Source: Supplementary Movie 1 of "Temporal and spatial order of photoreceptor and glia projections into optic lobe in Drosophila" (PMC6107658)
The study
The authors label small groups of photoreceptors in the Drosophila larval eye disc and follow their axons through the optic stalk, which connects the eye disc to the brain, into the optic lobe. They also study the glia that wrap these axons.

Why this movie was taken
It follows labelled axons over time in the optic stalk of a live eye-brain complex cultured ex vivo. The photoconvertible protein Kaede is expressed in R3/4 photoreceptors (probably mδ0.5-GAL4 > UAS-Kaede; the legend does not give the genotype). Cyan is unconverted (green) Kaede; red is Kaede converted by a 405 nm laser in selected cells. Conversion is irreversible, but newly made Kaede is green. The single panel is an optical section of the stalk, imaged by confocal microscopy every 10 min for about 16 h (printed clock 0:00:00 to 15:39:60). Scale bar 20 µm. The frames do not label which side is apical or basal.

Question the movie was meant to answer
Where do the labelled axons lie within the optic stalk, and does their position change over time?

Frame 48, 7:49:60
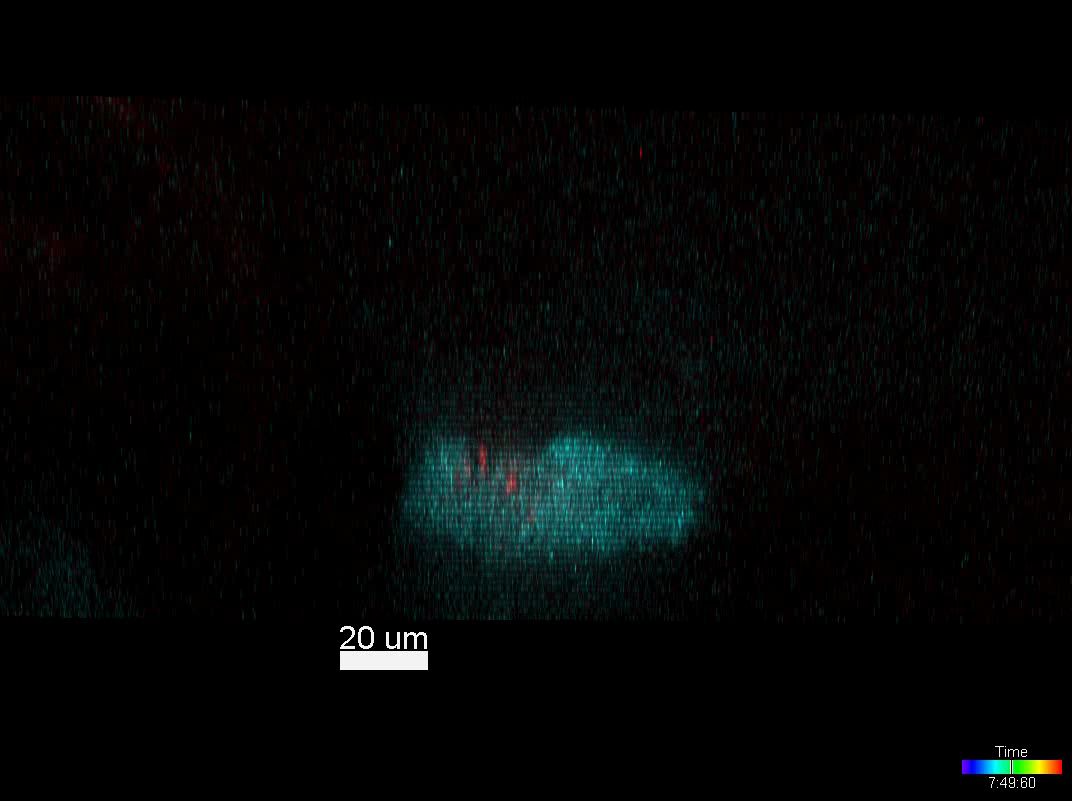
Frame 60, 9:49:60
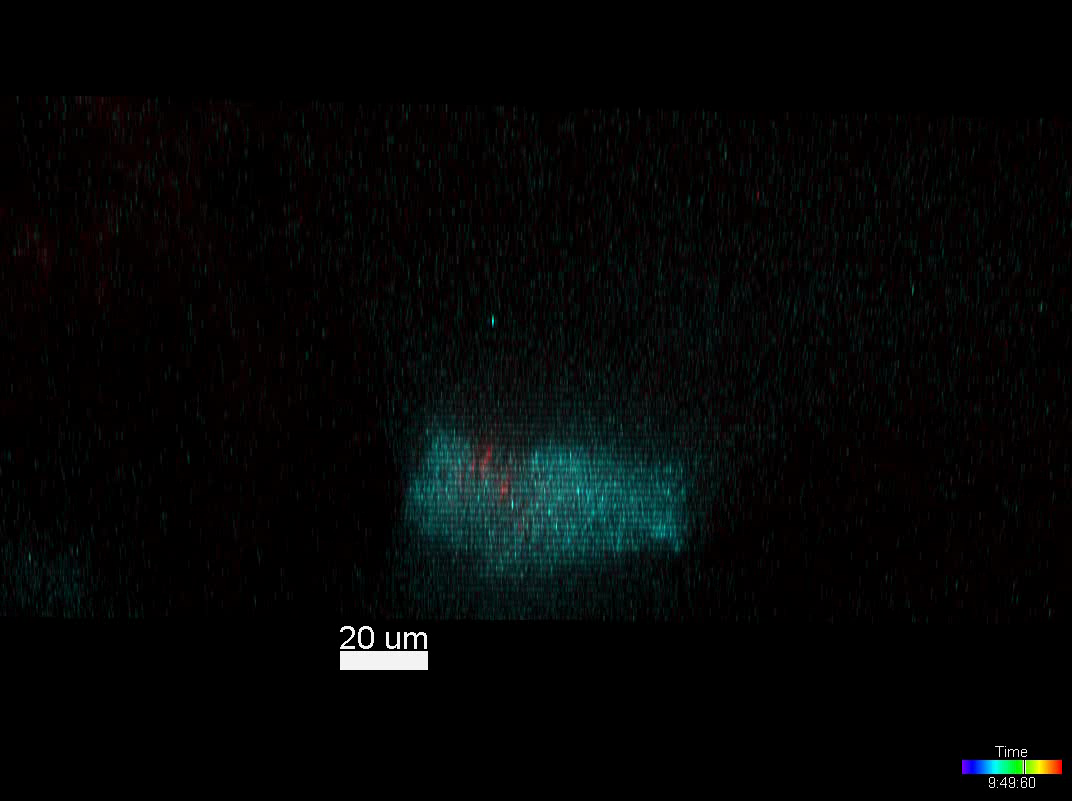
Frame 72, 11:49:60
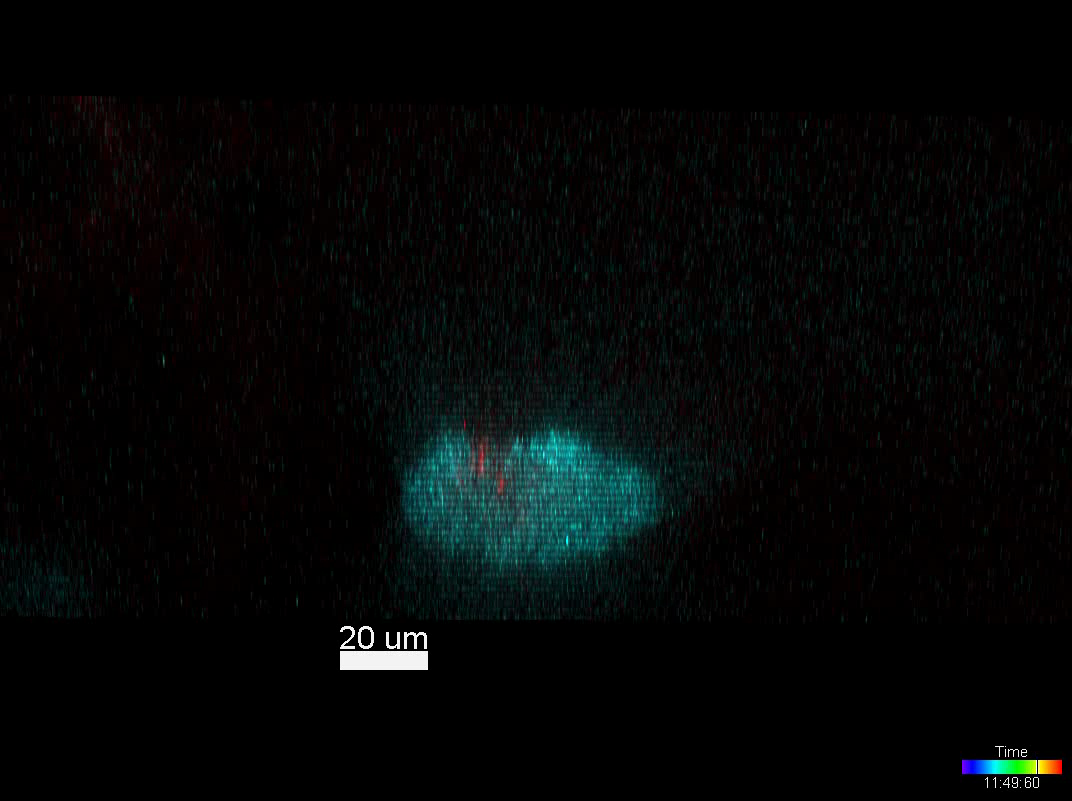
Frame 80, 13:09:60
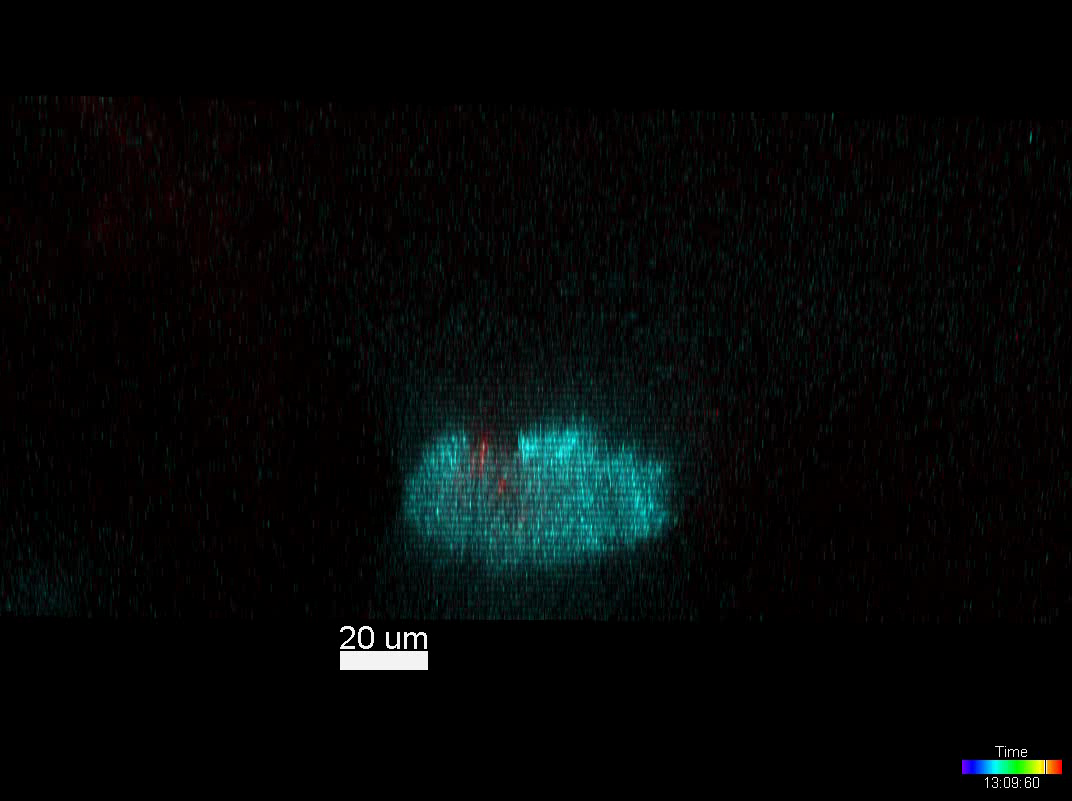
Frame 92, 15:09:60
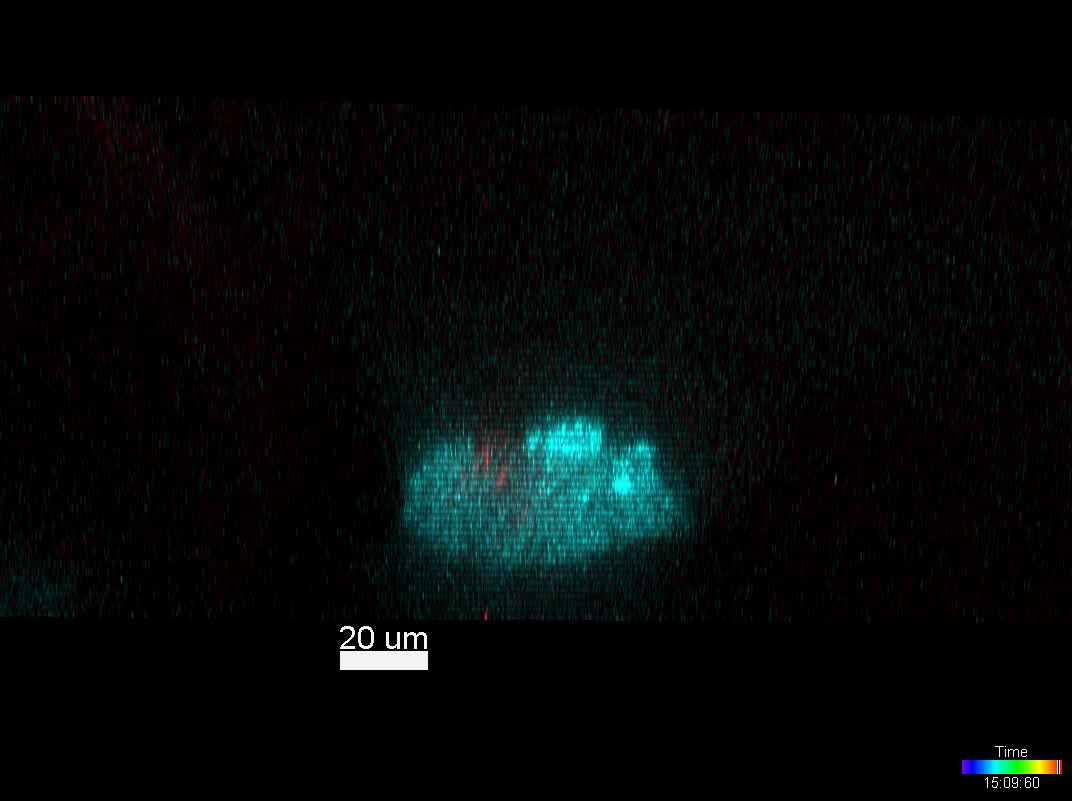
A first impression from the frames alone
A lobe of R3/4 axons bulges, flattens, re-forms and becomes a bright, sharply bounded block. Frames: a bulge is present by frame 46, flattens around frames 57-60, re-forms by frames 65-72, shows two clusters at frame 76 and ends as an intense block with a steep border facing the cohort. Adjacent stalk on the near-edge side brightens far less. Inference: many axons coalesce into one tract by adhesion or glial enclosure, or a group of strongly expressing young axons arrives together. The abrupt border suggests a physical compartment boundary within the stalk, which the background does not mention.

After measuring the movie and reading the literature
Bright patch in optic stalk: cause untested
In one cultured fly eye-brain preparation a bright, steep-sided patch really does appear on one face of the optic stalk; nothing in the movie shows a new walled-off axon bundle, and a shift of the very bright neighbouring eye disc into the fixed image plane is the slightly favoured but untested cause.

The test that would settle the cause, reading neighbouring sections of the original stack, cannot be run from this movie. What follows rests on one stalk in one section.

What is seen matches the first reader. On the upper face of the stalk, just beyond the red cohort, green signal bulges by frame 46, peaks near 52, sinks by 60, returns by 67 and ends as an intense block (64, 77, 46, 77 and 193 above background). From frame 60 to 95 it rises 4.2-fold, against about 1.4-1.5-fold in three neighbouring regions. Gain and saturation do not explain that. The border towards the cohort is 1-3 µm wide. In addition, a second patch brightens 2.9-fold, and the upper outline over the block rises about 9 µm, so part of the signal lies outside the earlier stalk.

My favoured reading, about 50%, is that disc tissue enters a fixed plane. Disc cell bodies far outshine the stalk in both live discs shown, only about 20 µm from the section line, and the paper's drawing puts the oldest cell bodies apical to and just in front of the stalk. The stalk shifts during filming, and the block brightens sharply at both upward shifts. Objects elsewhere in the plane come and go.

Several measurements go against it. Stalk width hardly changes. The red foci stay within about 2 µm, and the deeper one moves away from the block, as if displaced. Between frames 60 and 70 the block gains while the rest of that side loses signal, as local gathering would give; after frame 70 both gain. Real bundling therefore keeps about 15%.

The steep border need not be a wall: it faces axons whose green Kaede was converted to red, and both live stalk sections in Fig. 1 show old axons in a groove. Unequal green Kaede as the main cause gets about 25%. Arrival of young axons is unlikely, since the paper places them basally. No glial or membrane marker is present, so a compartment boundary is untested, although Fig. 4 shows wrapping-glia clones in separate stalk sectors.

The paper uses this movie for red-axon position only and mentions no block in the text or supplement read. All eight main figures were viewed; Supplementary Figure 3, which shows this disc, could not be opened. Searches listed no such report. "Artefact" is my best label, by inference rather than demonstration.

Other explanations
1. Unequal green Kaede: unconverted axons accumulate it while the converted cohort starts depleted (about 25%). For: integrated stalk green rises 2.6-fold and the cohort lags. Against: the left apical lobe, also outside the cohort, rises only 1.5-fold, and new outline is added.
2. Axons coalesce or glia enclose them (about 15%, of which about 12% for a glially bounded tract). For: clumps merge, the border is steep, the signal exchange at frames 60-70 and the 2 µm shift of one red focus. Against: no membrane or glial marker; no exchange after frame 70; the flattening coincides with a change of the whole stalk outline (right edge x712 at frame 57, x675 at 65), although frame-by-frame correlation is weak (r = 0.26).
3. Strongly expressing young axons arrive (about 3%). Against: the paper places young axons basally; the block is on the opposite face.
4. Laser, gain, focus or display change as the main cause (about 5%). Probably explains the frame 31 step, not a 4.2-fold local rise.
Remaining about 2%: something else.

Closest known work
Nearest: PMC6107658 (source; passages and all 8 main figures opened). Same stalk and label, apical old axons, midline groove, wrapping glia in discrete stalk sectors. Left as new: only the descriptive fact that one patch brightens and sharpens in one section late in culture.
PMC5042436 (passages opened): the laboratory's culture method; agarose used to limit discs drifting out of focus; green Kaede slowly recovers after conversion; two carpet glia barely overlap. No R3/4 stalk sections in the passages read.
PMC7595039 (passages opened): each carpet glia covers half of the eye disc; a lead for a boundary only.
PMC8722191 (passages opened): integrins for axon exit; wrapping glia organise axons in the stalk; no live stalk sections in the passages read.
Six searches listed no report of such a block.

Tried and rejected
Gain or saturation as whole cause: rejected. Block brightness against stalk outline, frames 31-75: weak (right edge r = 0.26, area r = 0.35). Step test at shifts: up at 2 of 2 upward shifts, while the left body falls at 80-81 (-5.6) and the second patch steps at only one (+15.6, against +1.4 at 61-62); suggestive, not decisive. Signal-exchange test: mixed, present at 60-70 and absent after. Red foci: no large plane or sample movement in x or y, though movement along the axons would not show. Haze above the stalk rises 5 to 14 together with total signal, so does not discriminate. Crop edge moves only a few pixels. Block-area pattern approaches the end state gradually (0.35, 0.61 at frame 49, 0.49 at 61, 0.85 at 85): does not separate entry from growth.

